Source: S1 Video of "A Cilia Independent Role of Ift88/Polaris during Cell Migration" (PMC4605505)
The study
The authors use MDCK (dog kidney epithelial) cells in which tetracycline switches on an shRNA against Ift88, a protein needed to build cilia. They scratch cell layers and test what Ift88 does in migrating cells and their microtubules.

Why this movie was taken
To measure microtubule dynamic instability (growth, shortening, pausing) in living cells. Ift88-i1 cells stably expressing α-Tubulin-YFP (labelled Tubulin-Venus in the frames; shown in grey, marks microtubules) were grown for two days, scratched, and filmed at the wound's leading edge 6 h later by TIRF microscopy (514 nm laser), which shows mainly the part of the cell near the glass. Left panel: -Tet, non-induced control. Right panel: +Tet, Ift88 depleted; the shRNA vector also carries a tetracycline-induced GFP reporter. Methods give 5 s intervals; the printed clock (right panel) runs from 00:00:00 to 00:01:55, read as 1 min 55 s; the file has 20 frames, so the exact frame spacing is unsure. Scale bar length is not stated for the video (10 µm in the related figure).

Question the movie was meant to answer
How do microtubules behave over time at the leading edge of migrating cells with and without Ift88 depletion?

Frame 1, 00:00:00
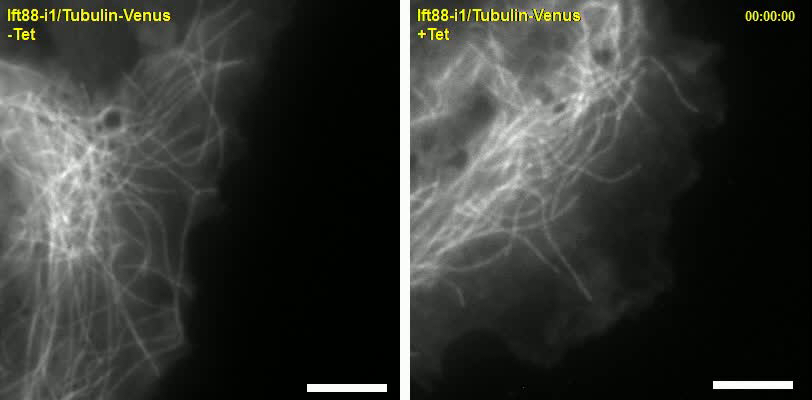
These are MDCK epithelial cells at a wound edge, 6 h after scratching, with microtubules marked by Tubulin-Venus. Microtubules are polymers of α/β-tubulin. From other work, their plus ends usually point toward the periphery and switch between growth, pausing and shortening as the GTP-tubulin cap is gained or lost. In migrating cells this lets them explore the lamella, deliver cargo and influence adhesion turnover. Ift88 belongs to the IFT-B complex that builds cilia; the experiment asks whether it also affects these cytoplasmic microtubules.

In the control, microtubules fan out from a dense central meshwork, and many reach the free margin, where some end and others bend to run along it. In the Ift88-depleted cell, most are packed into a thick band lying roughly parallel to the wound edge. Only a few single, curved microtubules enter the broad, ruffled lamella, and most stop short of its margin. The haze there is probably unpolymerised tubulin, perhaps with some light from the GFP reporter, so it cannot be read as tubulin level.

Depletion may therefore limit how far microtubules extend or persist, but a wider lamella or cell-to-cell variation could give the same picture. One still frame cannot tell growing ends from shrinking ones; the isolated tips in the lamella should.

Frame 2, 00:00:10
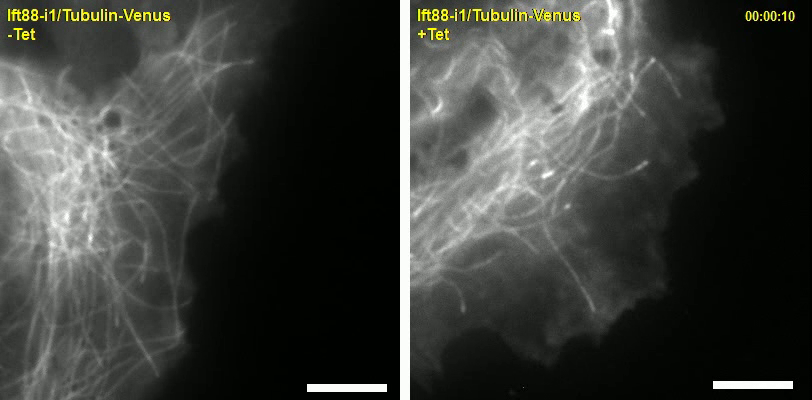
Neighbouring microtubules in the Ift88-depleted lamella switch independently between growth and shortening, which is dynamic instability, so depletion has not frozen them. Over 10 s, the isolated microtubule in the upper lamella loses length from its outer end. The long one pointing toward the lower margin extends, and the curved one between them gains slightly. A short end beside the band has withdrawn. If the bar is 10 µm, the loss is about 3 µm and the larger gain about 1.5 µm. Shortening faster than growth is expected once a GTP-tubulin cap is lost, but two positions cannot establish steady rates.

In the control, one upper microtubule lengthens by about 1 µm while a long lower one keeps its tip in place, probably paused. Both cells therefore contain dynamic ends, with no clear difference yet.

The intense short segments in the depleted cell probably mark stretches lying closer to the glass in TIRF, not newly added tubulin, since Tubulin-Venus labels the whole lattice.

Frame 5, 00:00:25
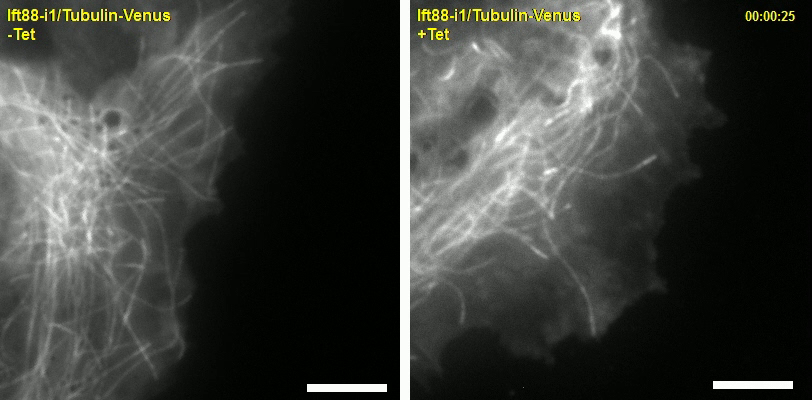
Individual microtubules in the Ift88-depleted lamella move between dynamic phases while sharing the same cytoplasm. The upper one, which was shortening before, now holds its end steady, so it has probably paused or been stabilised. The long lower microtubule extends nearly 3 µm (if the bar is 10 µm) and comes close to the cell margin, advancing at every 5 s step; about 11 µm/min over 15 s fits sustained polymerisation. The curved one between them gains about 1 µm, and one leaving the band's lower end grows about 2 µm by 20 s, then stalls. Depleted cells can therefore still send microtubules to the margin, which weakens a strict limit on extension.

Within the band, one microtubule bends into a hook, probably under motor or actin-driven force.

In the control, the upper microtubule grows about 1 µm early and then stays nearly still, and the lower one remains paused, but one behind it grows about 4 µm between 10 and 20 s, roughly 23 µm/min. Growth and pausing thus occur in both cells; too few ends are traceable to compare rates.

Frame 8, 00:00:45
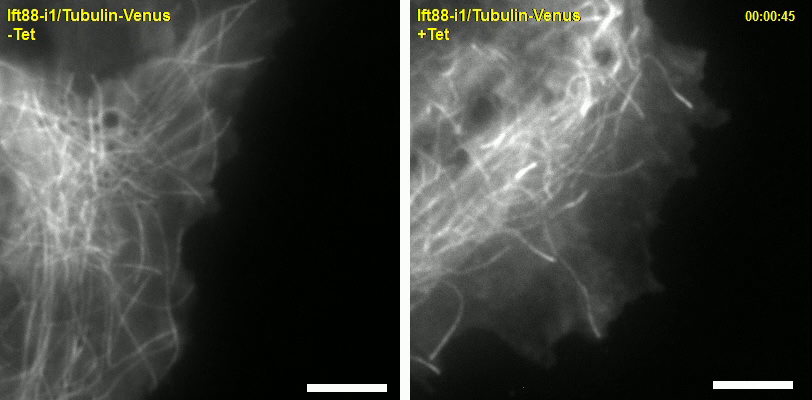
The curved microtubule in the Ift88-depleted lamella shows what looks like a catastrophe, the switch from growth to shortening. Its tip advances about 1.5 µm by 40 s (if the bar is 10 µm), then draws back about 3 µm in the next 5 s. That fits rapid depolymerisation after loss of the GTP-tubulin cap, although its dimming end may also have lifted out of the TIRF field.

Its upper neighbour does the reverse: having shortened and then paused, it regrows about 2 µm toward the margin, so its earlier stop was not lasting stabilisation. A microtubule from the band's lower end grows steadily, about 6 µm in 20 s, toward the edge, while the long one already there stays paused. Depleted cells therefore sustain both growth and recovery, further weakening a simple block on extension.

The hooked microtubule in the band now coils into a loop, consistent with continued compressive or motor force.

In the control, the upper tip remains paused, but one microtubule rounds the lower margin and grows about 4 µm along the wound edge by 40 s. That is roughly 15 µm/min, close to the depleted cell's long run, so these two runs give no hint of slower growth after depletion. Another control end gains about 2 µm by 30 s, then stalls.

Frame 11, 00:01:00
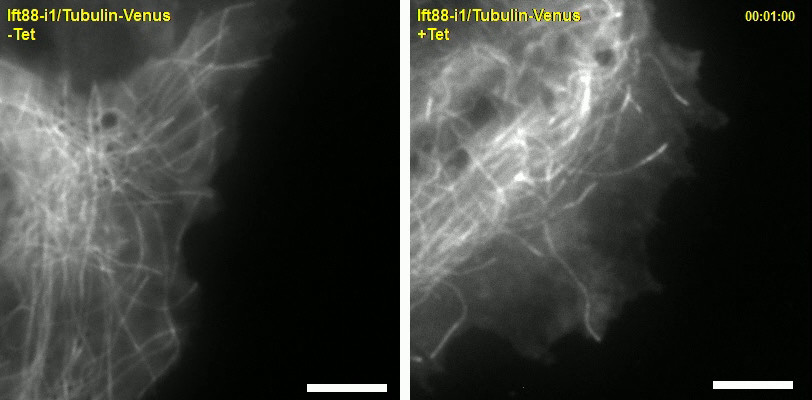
The curved microtubule in the Ift88-depleted lamella shows an apparent rescue, the switch from shortening back to growth. Its tip advances in each 5 s step, about 4 µm in all if the bar is 10 µm, slightly passing its earlier position. That is roughly 15 µm/min, plausible for growth in epithelial cells, and steady advance fits polymerisation better than a tip merely settling back into the TIRF field. So depletion does not abolish rescue, though its frequency cannot be judged from one event.

The long lower microtubule draws back about 2 µm from the margin at 00:50 and returns within 5 to 10 s, either a short catastrophe and rescue or a tip dipping off the glass. A short end beside the band gains about 1.5 µm, while the upper one slips back slightly.

In the band, the loop partly opens and other microtubules bow into arcs, probably from shifting motor or actin-driven forces. An intense segment vanishes within 5 s, through either loss of polymer or movement off the glass.

The control shows the same switching: one microtubule heading for the margin gains nearly 2 µm by 00:55, then loses about as much in the next 5 s, which fits a catastrophe, while the upper tip advances about 1 µm.

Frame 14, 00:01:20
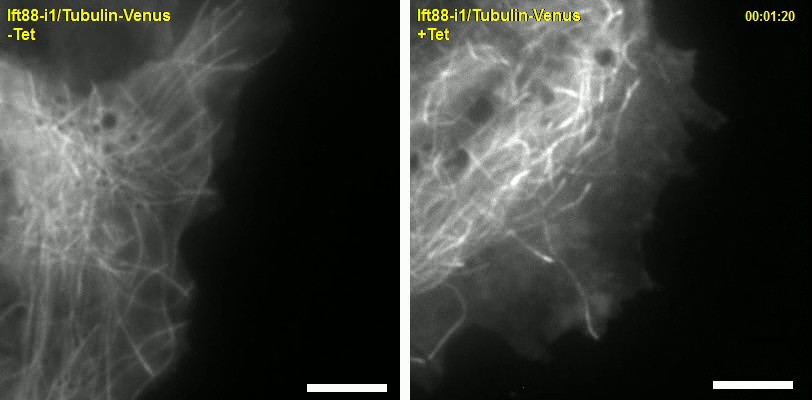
Two microtubules in the Ift88-depleted lamella return to shortening, so the curved one's rescue was brief. Its tip slips back about 1 µm by 01:10 (if the bar is 10 µm), then retreats about 6 µm in 10 s, more than twice its earlier growth speed, as expected of depolymerisation after loss of the GTP-tubulin cap. The upper one withdraws about 3.5 µm over the same 20 s. Both dimmed as they receded, so lifting out of the TIRF field may exaggerate the loss.

The long lower microtubule again leaves the margin, ending about 3 µm back at 01:10, and returns by 01:20 at about 16 µm/min. This second excursion, at a growth-like speed, suggests repeated catastrophe and rescue near the edge, though tip movement off the glass remains possible. In kidney LLC-PK1 cells, APC and KIF2A destabilise microtubule ends at the cell edge, opposing CLASPs (PMC11617872); whether they act here is a guess. A short end beside the band barely moves.

In the control, the microtubule that had just shortened regrows about 4 µm and reaches the margin by 01:20, an apparent rescue at about 12 µm/min, and the upper tip stays at the edge. Both cells thus show growth, shortening and recovery.

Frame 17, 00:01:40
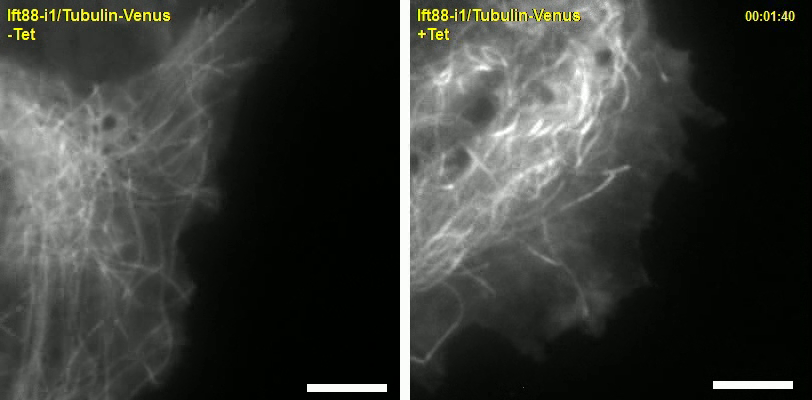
The Ift88-depleted lamella refills as two microtubules recover. The curved one stops shortening: its faint remaining end becomes intense by 01:25, probably by moving closer to the glass, then advances about 1.5 µm by 01:40 (if the bar is 10 µm). That fits a second rescue, but at about 6 µm/min, slower than the first. A short microtubule beside the band loses about 2.5 µm by 01:25, then grows more than 5 µm in 15 s, about 20 µm/min, until it meets the curved one. Neighbours in the same cytoplasm thus grow at very different speeds.

The long lower microtubule retreats about 2 µm at 01:25, nearly regains the margin by 01:30, then ends more than 2 µm back at 01:40. Repeated withdrawal means that reaching the margin does not stabilise it lastingly.

In the band, the loop forms a tight hairpin that vanishes by 01:40, leaving short intense segments nearby. Breakage under bending is possible, but so is movement off the glass.

In the control, the upper end fades back about 3 µm from the margin by 01:25, and a neighbour loses about 2 µm by 01:40, by shortening or by leaving the TIRF field, while others still reach the margin.

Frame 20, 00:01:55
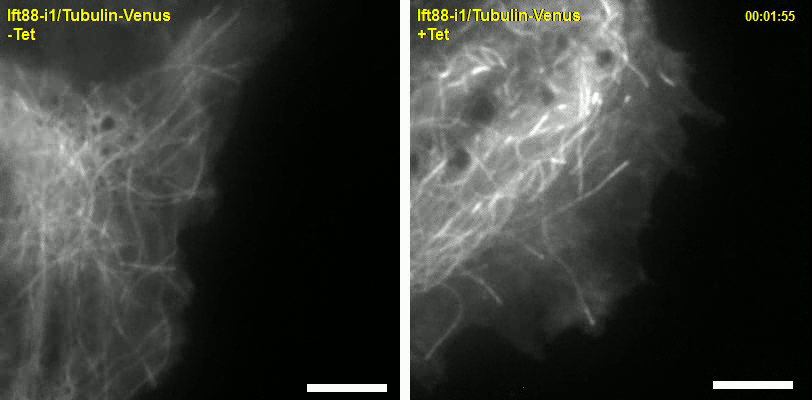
Microtubules in the Ift88-depleted lamella mostly recover or extend, so the movie ends with dynamic instability still running. The long lower one creeps back about 1.5 µm toward the margin (if the bar is 10 µm), most of it after 01:50. That fits another rescue. The upper one gains about 0.7 µm by 01:45 and then holds. The curved and short microtubules now overlie each other; their shared tip advances about 1.3 µm by 01:50, then slips back about 1 µm, and by then a single line remains, so the tip can no longer be assigned to one of them. A short one beside the band's lower end adds about 1 µm and stalls. Another emerges about 2.5 µm from the band's outer side, mostly within 5 s, about as fast as the quickest growth seen earlier, so polymerisation could account for it, although sliding or movement into the TIRF field is possible.

In the band, a small ring appears at 01:45 and opens, consistent with continuing bending forces.

In the control, a lower microtubule reaches about 1.5 µm further toward the margin by growth or straightening, and an upper one extends about as much. Ift88 depletion thus leaves growth, pausing, shortening and apparent rescue possible; whether it changes their rates or frequencies needs many tracked ends in many cells.

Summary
Microtubules at the wound edge undergo dynamic instability: each end grows while its presumed GTP-tubulin cap lasts, shortens when it is lost, and may pause or be rescued. In the control, many microtubules fan through the lamella to the free margin throughout, and traceable ends grow, shorten and recover. In the Ift88-depleted cell, most lie in a band roughly parallel to the edge, and few enter the broad lamella. Those few behave independently. The upper one shortens by 00:10, pauses, regrows by 00:45 and withdraws by 01:20. The curved one apparently undergoes catastrophe at 00:45, rescue by 01:00, renewed loss by 01:20 and slow regrowth from 01:25. The long lower one grows to near the margin by 00:25, then repeatedly retreats 2–3 µm (00:50, 01:10, 01:25, 01:40), returning fully or partly each time. Another reaches the edge by 00:45 and stays. A short one beside the band grows more than 5 µm from 01:25 to 01:40. Movement out of the TIRF field may exaggerate some losses. Lengths assume a 10 µm bar.

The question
The movie answers partly. Ift88-depleted microtubules still grow (00:10–00:45, 00:45–01:00, 01:25–01:40), pause (00:10–00:30), shorten (00:45, 01:20) and apparently recover (01:00, 01:55), so depletion does not abolish dynamic instability. Control ends also grow (00:10–00:40), apparently shorten (01:00, 01:25) and recover (01:20). The longer growth runs overlap, roughly 12–23 µm/min in the control and 6–21 µm/min in the depleted cell, so no difference in speed is evident. The outer 5 µm of the depleted lamella holds about a quarter of the control's microtubule length per area throughout, so arrangement or number differs more visibly than dynamics. In MDCK cells lacking Kif3a, a kinesin-2 subunit needed for cilia, growth tracks also run parallel to the wound, and ends grow slower and pause more (PMC3641035); the arrangement here looks similar, but the dampening is not evident. With one field per condition and few traceable ends, the movie cannot show whether rates or transition frequencies change, or whether depletion causes the sparse lamella.

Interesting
1. The depleted cell's margin becomes scalloped, its concave stretches drawing in about 2–3 µm by 01:55 while one pointed tip stays almost fixed. The control edge also draws in, by up to about 2 µm. The tips may be adhesion-anchored points under actomyosin tension. The shape change is clear; its cause is a guess. Image paxillin and actin with and without a myosin inhibitor, in many cells.

2. Two depleted-cell microtubules behave differently at the margin: the one at the band's lower end stays for over a minute (00:45–01:55), while the long lower one repeatedly leaves and returns. Local balance between CLASPs, which stabilise ends, and APC–KIF2A, which destabilises them at the edge of LLC-PK1 cells (PMC11617872), could explain this. I am fairly sure of the contrast, not the mechanism. Track EB1, CLASP and KIF2A at these sites, then deplete each.

3. Microtubules in the depleted cell's band hook, loop and form a hairpin (00:25–01:40), suggesting compression or motor forces. Bending is fairly certain; a link to Ift88 is not. Inhibit dynein or myosin separately and measure curvature in both conditions, using 3D imaging to detect breakage.

